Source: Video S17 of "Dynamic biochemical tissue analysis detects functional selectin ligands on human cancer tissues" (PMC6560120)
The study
The authors perfuse microspheres coated with a selectin or an antibody ("probes") over sections of human tissue in a parallel plate flow chamber at a set wall shear stress, and film how the probes behave at the tissue surface. Selectins are adhesion receptors; the method is meant to test for selectin ligands on tissue under flow.

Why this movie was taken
It belongs to a set comparing tumour sections with and without sialidase, an enzyme that cleaves terminal sialic acids, sugars prominent in selectin ligands. The tissue here is a formalin-fixed, paraffin-embedded section of human lung bronchioloalveolar carcinoma, treated with sialidase. The probes are 10 µm polystyrene beads coated with human P-selectin, seen as black circles; 500,000 probes/mL, 0.50 dyne/cm². Single greyscale panel, no fluorescent marker. Video for probe counting was captured at 10 frames per second, but the interval between frames in this file is not stated. No clock or scale bar is printed. The companion movie shows the same tumour type without sialidase.

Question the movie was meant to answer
How do P-selectin probes interact with this tissue under flow after sialidase treatment, and how many adhere?

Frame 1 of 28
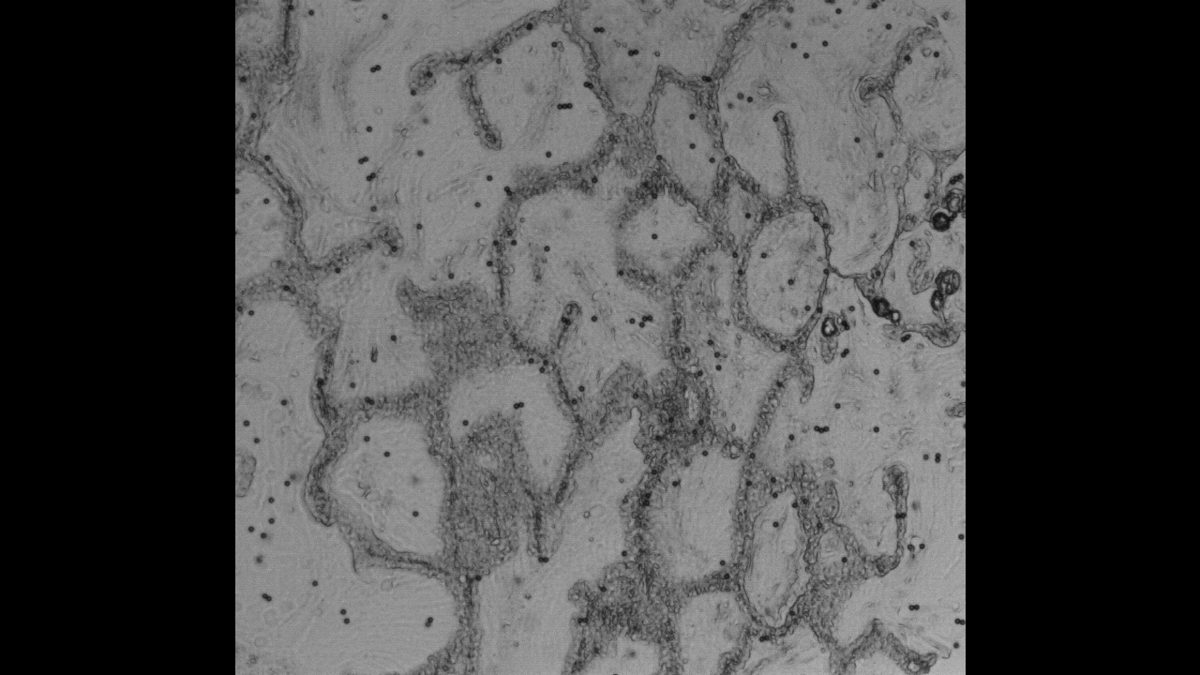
The tissue is bronchioloalveolar carcinoma of the lung, a tumour whose cells typically grow along existing alveolar walls. That fits the frame: thin, cell-lined septa branch and join around open airspaces, thickening in places into denser cellular patches, and some septa end freely where the section plane cut them. The cells are fixed and dead, so they cannot respond; what remains to be tested is the glycans and proteins preserved on the cut surface.

In the body, P-selectin on activated platelets and endothelium catches passing cells through fast-forming, short-lived bonds that allow tethering and rolling. Its best-known ligands carry sialyl Lewis x, and on PSGL-1 also sulfated tyrosines. Sialidase should disable ligands that need terminal sialic acid, while sulfate-dependent binding, for example to some glycosaminoglycans, could survive. Here the geometry is inverted: the selectin rides on the bead and the tissue supplies the ligand.

Many P-selectin probes are already in the field, singly and in small clusters. Some overlie septa, but many lie over airspaces, where there is little or no cellular surface to bind. Their distribution therefore shows no obvious preference for tumour cells, and a single frame cannot separate bound, rolling and freely carried probes. Their motion over the next frames must decide that.

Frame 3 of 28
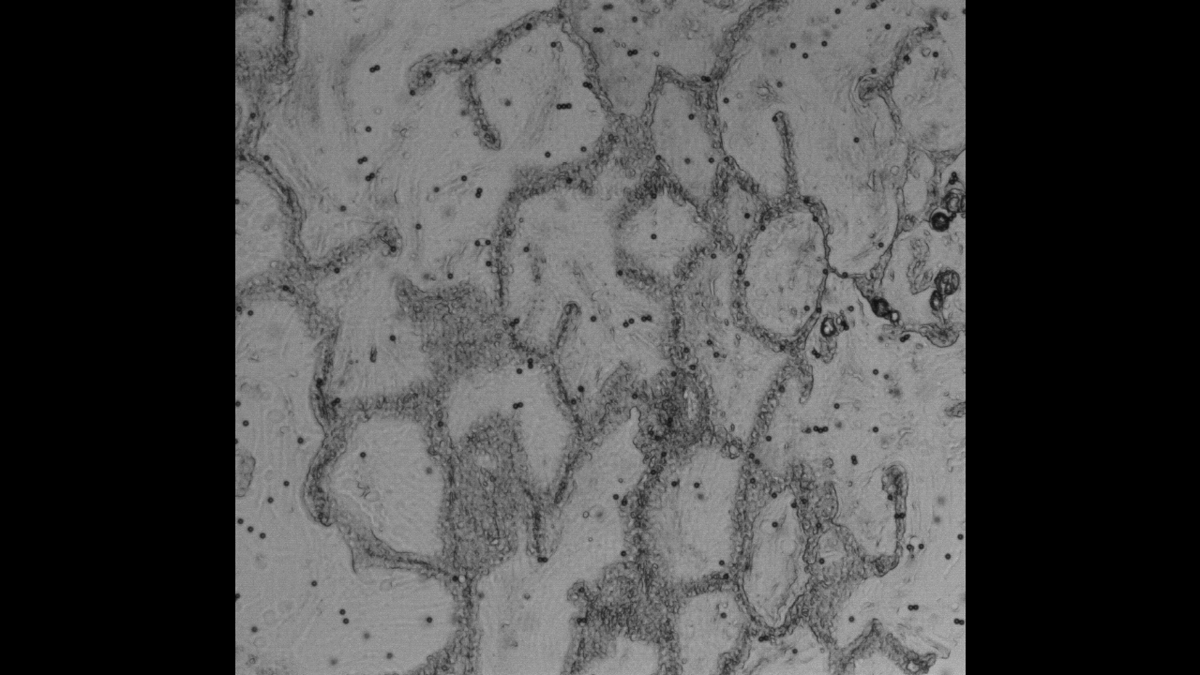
Flow now separates two probe populations. Many P-selectin probes hold their place on septa against the shear, but so do pairs and a triplet over airspaces. Firm attachment therefore does not require tumour cells. Residual luminal secretion or the slide surface probably contributes, and nonspecific sticking is possible.

Other probes travel right to left at very different speeds. A doublet crosses the open space beside the septa at roughly eight bead diameters per frame, as expected for free carriage. In the oval airspace two probes move at about 2.3 and 4.3 diameters per frame, while another passes a stationary neighbour on its wall at about two. The slower travel could reflect short-lived bonds that form and break, hence rolling on sialidase-resistant ligands, but also drag close to an uneven surface. Smooth, uninterrupted steps would favour drag; pauses would favour bonds. The frames so far cannot decide this.

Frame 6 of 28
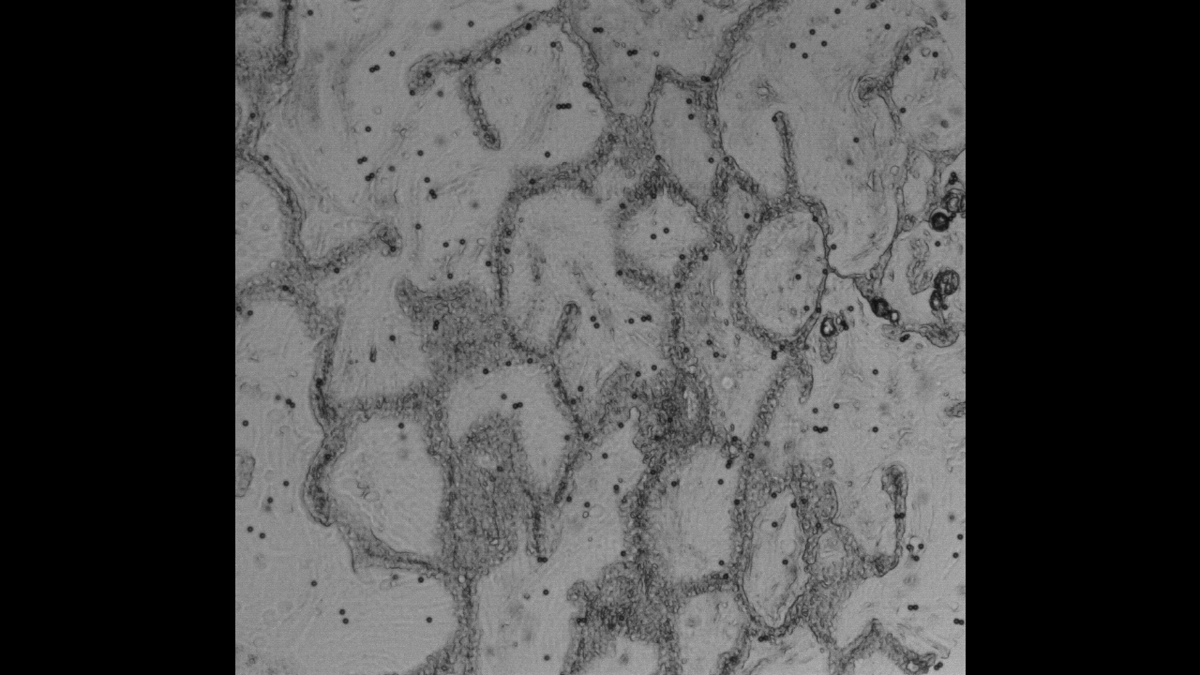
Most moving P-selectin probes look carried rather than rolling, with a few exceptions. The doublet that left the open space advances eight to nine diameters in every step and runs onto a septum without slowing. One probe has entered the oval airspace by crossing its thin septum at about 3.2 diameters per frame before and after, and another left through the opposite cell-lined wall at about four and a half. These steady tracks favour hydrodynamic drag, with speed set by height above the surface. If frames are 0.1 s apart, an unbound 10 µm bead skimming the wall at this shear would travel one to two diameters per frame, just under the commonest pace of 2 to 2.5.

Beside the left wall of the central airspace, one probe drops from about two diameters to one while its leader on the same line keeps its pace, and another crosses that wall at only 1.1 to 1.4. A doublet that crossed the far-left septum at 3.4 shortens its step to 2.5 over faint material in the airspace beyond. Brief bonds or surface relief could brake them. The attached singles, pairs and triplet stay put, so those contacts outlast the interval.

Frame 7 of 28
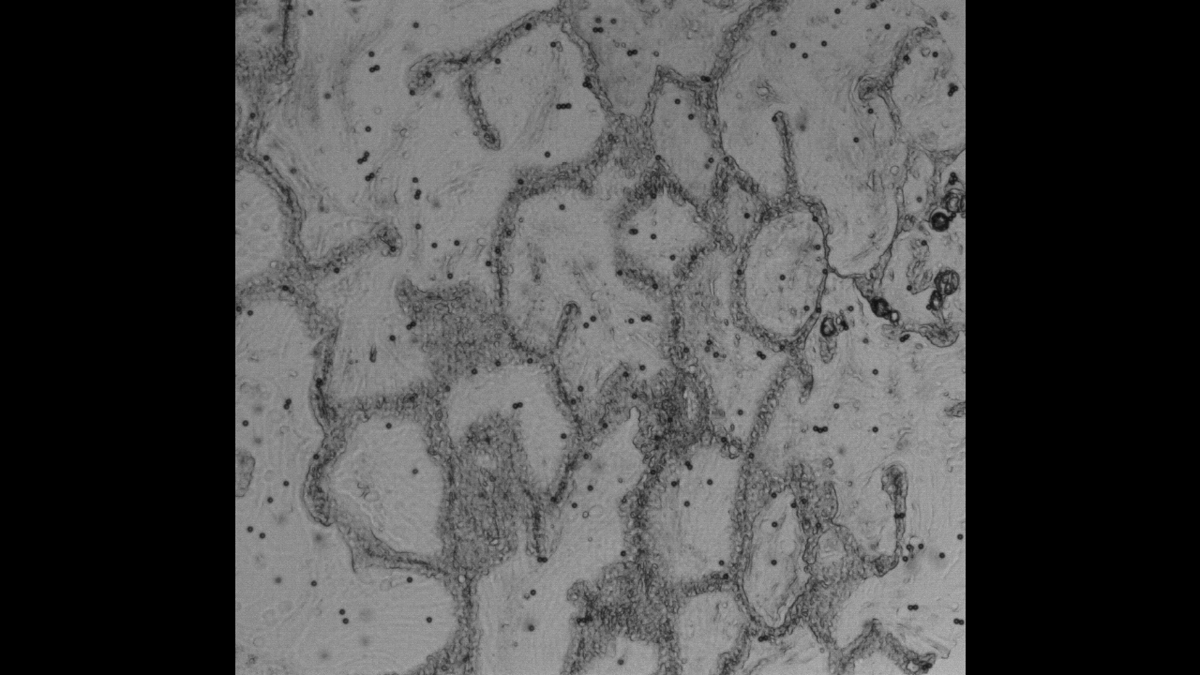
A P-selectin doublet now seems to be caught. In the airspace beyond the far-left septum, its leading bead stops dead while the trailing bead swings round it, as expected when shear turns a pair about one anchored contact. The anchor lies on faint luminal material rather than on tumour cells, and needs longer to prove lasting.

Most moving probes are still swept past. Singles beside the short free-ended septum and on the dense cellular patch advance about 2 to 2.4 diameters per frame, a shared pace that suits hydrodynamic transport near the wall. Another probe enters the oval airspace across its septum at about three, without arresting. One exception, left of the central airspace, keeps to about one diameter per frame, so short-lived bonds may be braking it.

Beside the short septum, two probes that looked paired separate: one holds while its neighbour moves on about two diameters. Proximity therefore does not show attachment, so probes must be counted by persistence. The triplet and the airspace pair remain fixed, as does a probe on the dense patch. Residual binding and nonspecific adhesion cannot be told apart here.

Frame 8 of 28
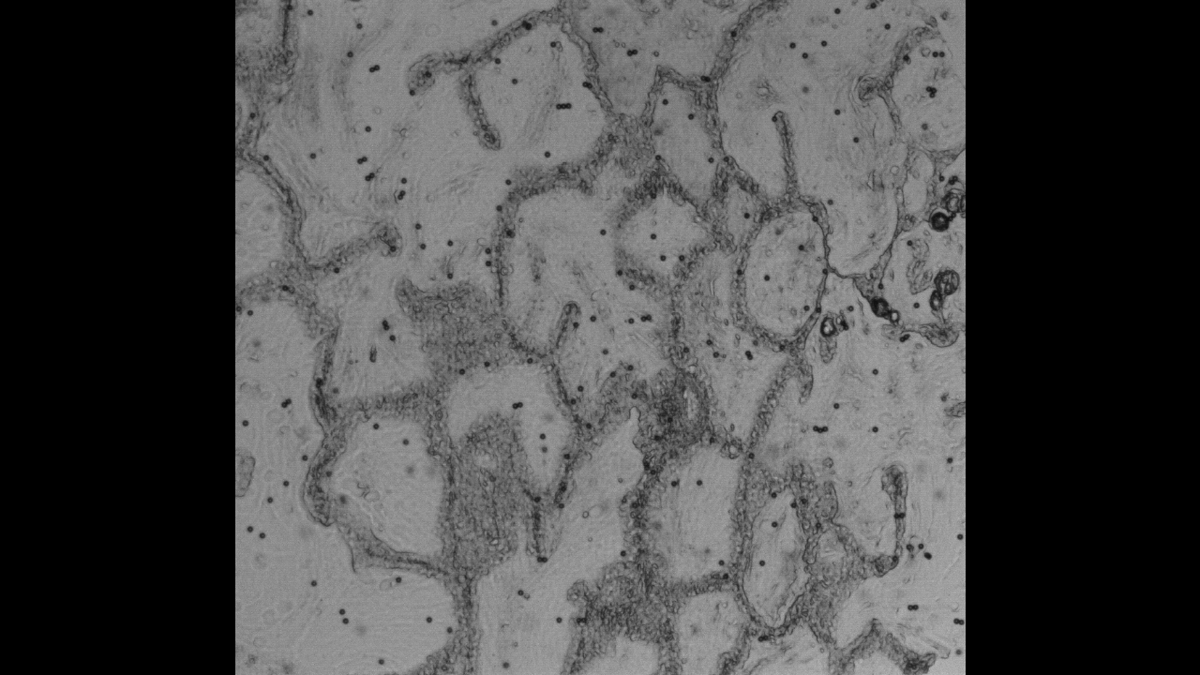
The P-selectin doublet beyond the far-left septum is now held: its first bead has not moved for two intervals, and its partner has swung to the downstream side, so the pair lies along the flow. This is a new capture, though over luminal material, not cells. One anchoring contact evidently resists the drag on two beads; residual secreted ligand or nonspecific sticking could supply it.

A release happens too. Near the dense debris at the upstream edge, a probe that had rested against a fixed doublet for six frames has let go and is carried off, so some contacts last several frames and then fail.

Elsewhere bound and passing probes share the same surface. Along the lower edge of the dense cellular patch, one probe holds while two close by move 2.3 to 2.4 diameters. The probe that left its neighbour takes another two-diameter step to reach the short septum; whether it arrests there is not yet clear. A doublet travels about five diameters past a stationary single while turning, as expected for joined beads tumbling in shear. Passing speeds now span about one to twelve diameters, which fits varying heights, though bonds could slow the slowest.

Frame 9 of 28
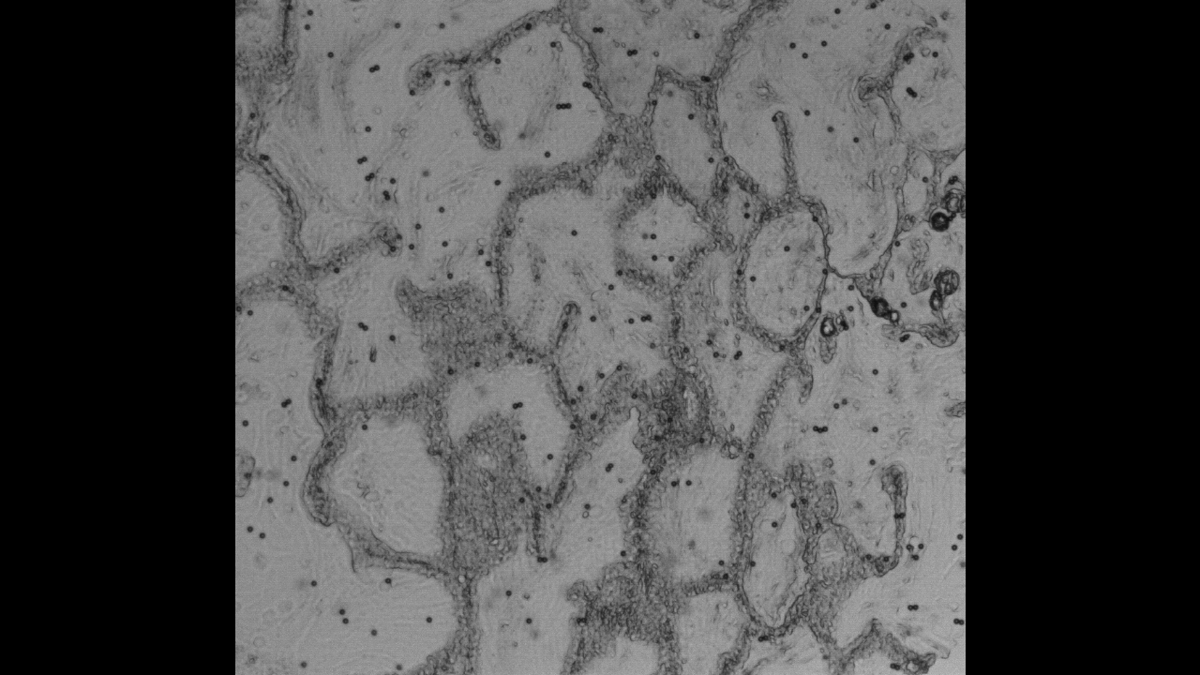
Shear keeps carrying most P-selectin probes over the tumour cells without capture. The probe that reached the short free-ended septum takes another step of about two diameters along it instead of arresting, while its former neighbour stays fixed.

Many slow probes share steps of roughly 2 to 2.5 diameters, on the dense cellular patch and in cell-free lower airspaces alike. A similar pace with and without cells beneath favours near-wall transport over ligand-dependent rolling; faster probes probably travel higher in the flow.

One probe left of the central airspace breaks this pattern. It has averaged about 1.1 diameters per frame since frame 5, half the shared pace, while a probe just ahead on the same line kept to 2.2. Because both crossed the same ground, the difference probably lies in the bead: a denser selectin coat forming brief bonds, or a path closer to the surface.

The newly caught doublet beyond the far-left septum holds, as do the triplet, the airspace doublet and one probe on the upper septum. The bonds behind these fixed contacts remain unidentified.

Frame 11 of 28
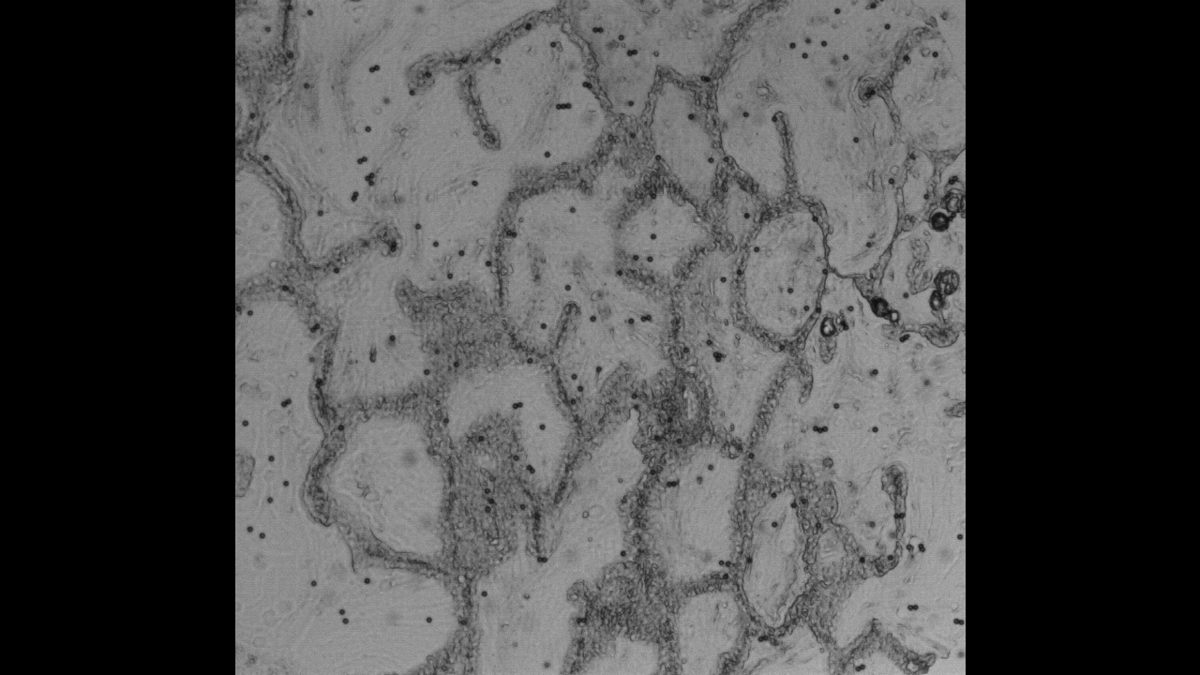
The tumour cells still do not visibly stop the passing P-selectin probes, even where probes seem to gather on them. Three probes now sit close together on the dense mass inside the airspace, but they arrived at steady, different speeds of roughly three, five and ten diameters per frame, so this looks like a chance meeting rather than capture.

A doublet crosses the left septum at about four and a half diameters per frame, and another runs up beside the mass at about eight. Two contact surfaces per doublet thus bring no detectable braking here. One single probe covers about twelve. If frames are 0.1 s apart, it probably travels more than 20 µm above the surface, too high to sample ligand. Simulations of 10 µm selectin beads at a similar shear rate likewise conclude that some beads pass too far from the wall to bind (PMC2787012).

The slow probe left of the central airspace still makes only about one diameter per frame, in uneven steps. The triplet, the airspace doublet, the doublet caught beyond the far-left septum and the pair at a septum tip remain fixed, so durable attachment continues both on and off tissue.

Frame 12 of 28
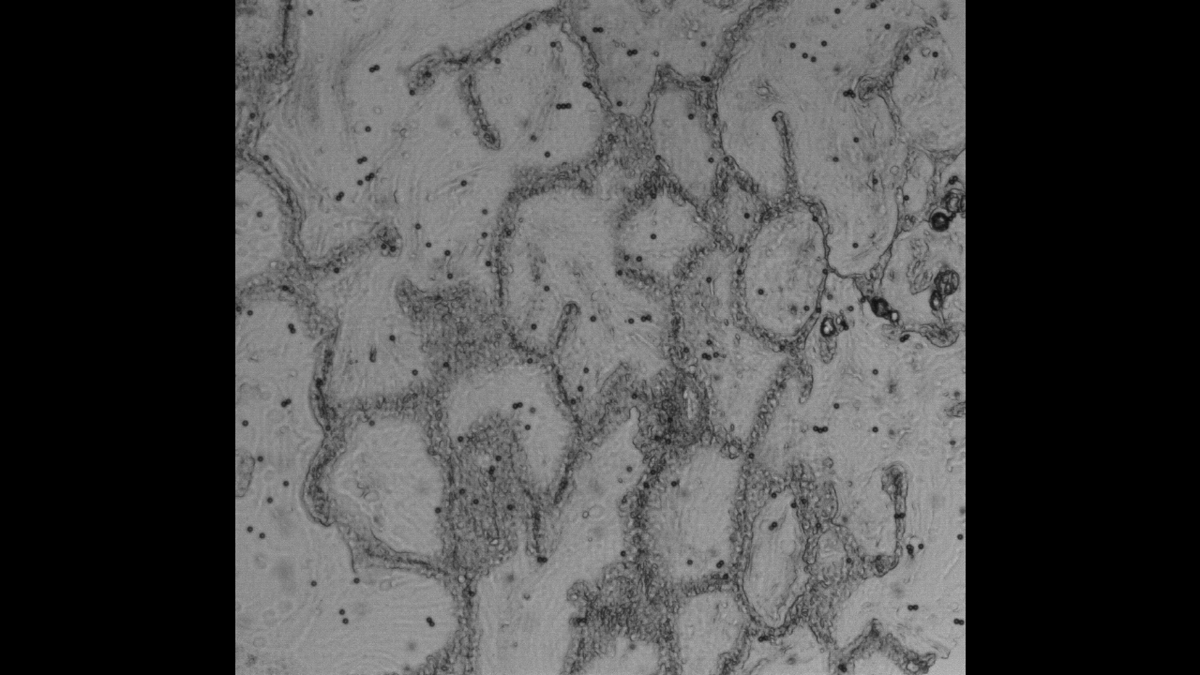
The tumour cells again fail to hold the P-selectin probes passing over them. The cluster on the dense mass breaks up at once: its three probes move on by about three, five and ten diameters, matching their arrival speeds. That supports a chance meeting, and it shows neither tissue bonds nor contact between probes slowing them detectably.

The fast doublet now runs onto this mass at about eight diameters per frame, turning as it goes. Along the cellular patch above, two probes advance 2.2 to 2.4 diameters while another stays fixed on the nearby septum. Speeds that persist over cells are what near-wall transport predicts, though bonds much shorter than a frame could escape notice.

At the foot of the free-ended septum below the right-hand open space, a probe grazes two fixed ones in turn, its step shortening from 3.4 to 2.7 diameters. The slow probe left of the central airspace speeds up slightly to 1.5. The triplet, the airspace doublet beside the mass and the septum-tip pair hold. A probe below the septa has gained a neighbour, but one frame cannot show whether this is attachment or passing.

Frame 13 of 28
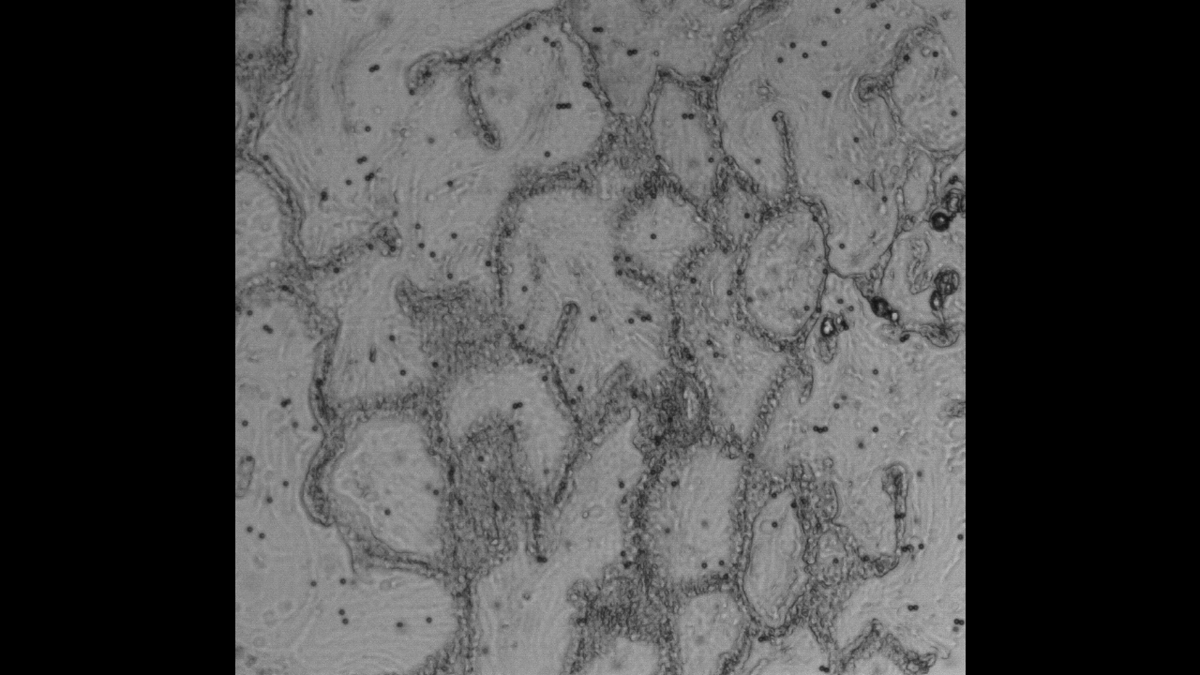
Shear still carries P-selectin probes across the tumour cells without a visible capture on them. The fast doublet clears the dense mass in one step of about eight diameters and is now over the septum on its far side. Single probes over the mass advance about 2.6 to 5.5 diameters. On the cellular patch above, two keep to just over two diameters while their neighbour on the septum stays fixed. Sustained motion over this much cell surface suggests bonds are too few or too brief to brake most probes.

At the foot of the free-ended septum below the right-hand open space, one probe does slow sharply, from 2.7 diameters to about 1.2, as it slides round a fixed probe and comes to lie against its downstream side. Tissue ligand, bead-to-bead contact or shelter from the flow could hold it there; persistence must decide.

The neighbour gained by the probe below the septa was passing: one probe remains, while the other has moved on more than six diameters. At that speed it was probably higher in the flow, so their contact may have been only overlap in projection. A fixed probe in the small angular airspace now has a neighbour too. The triplet, airspace doublet and septum-tip pair hold.

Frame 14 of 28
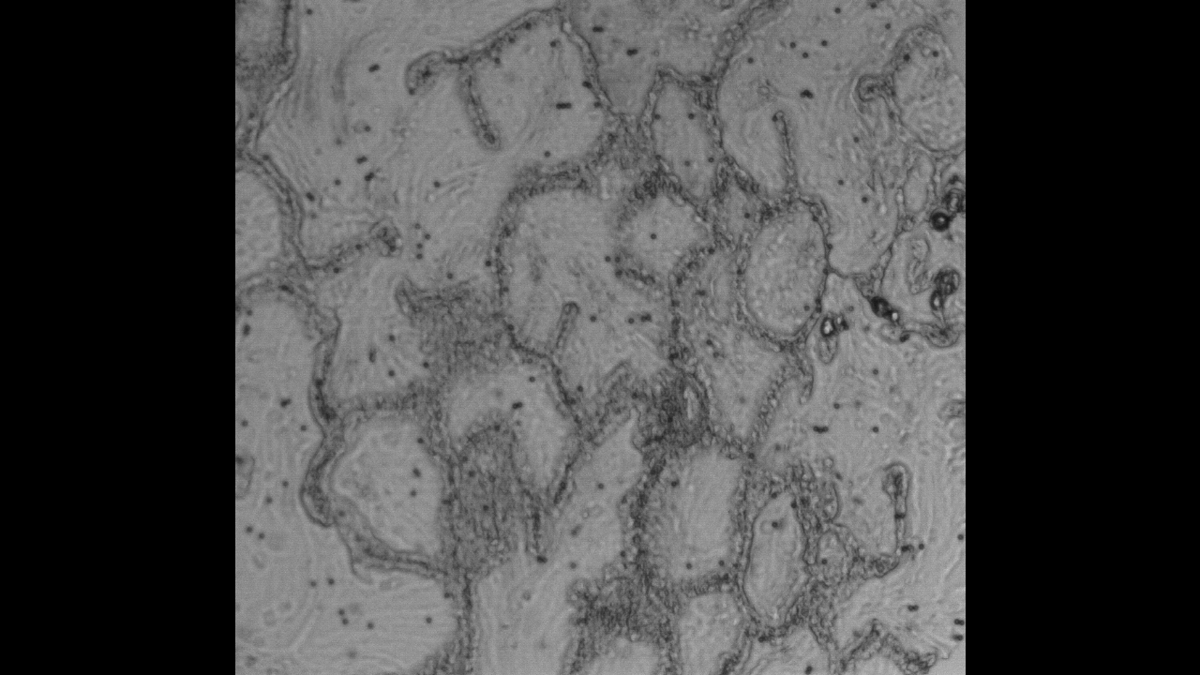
Shear still sweeps P-selectin probes across the tumour cells, and I see none newly held on them. On the dense mass, probes advance about 2.1 to 2.9 diameters; the dark spots that keep their place there were already part of the tissue in earlier frames. The image is losing focus, so faint outlines on cells should not be read as tethers.

The better capture candidate lies at the foot of the free-ended septum below the right-hand open space. The probe that slid round a fixed one has kept its place against that probe's downstream side through its first full interval. Such pairing resembles secondary capture, but a tissue ridge or bead-to-bead sticking would look the same.

Elsewhere, cell contact makes little visible difference. Probes on the cellular patch and in the airspaces beside it share steps of roughly 2 to 2.5 diameters, again favouring near-wall transport. Another crosses a cell-lined septum at about three diameters without arresting.

The fixed probe in the small angular airspace has lost its neighbour, so that pairing was transient. The triplet, airspace doublet and septum-tip pair hold, so older contacts persist while new ones remain rare.

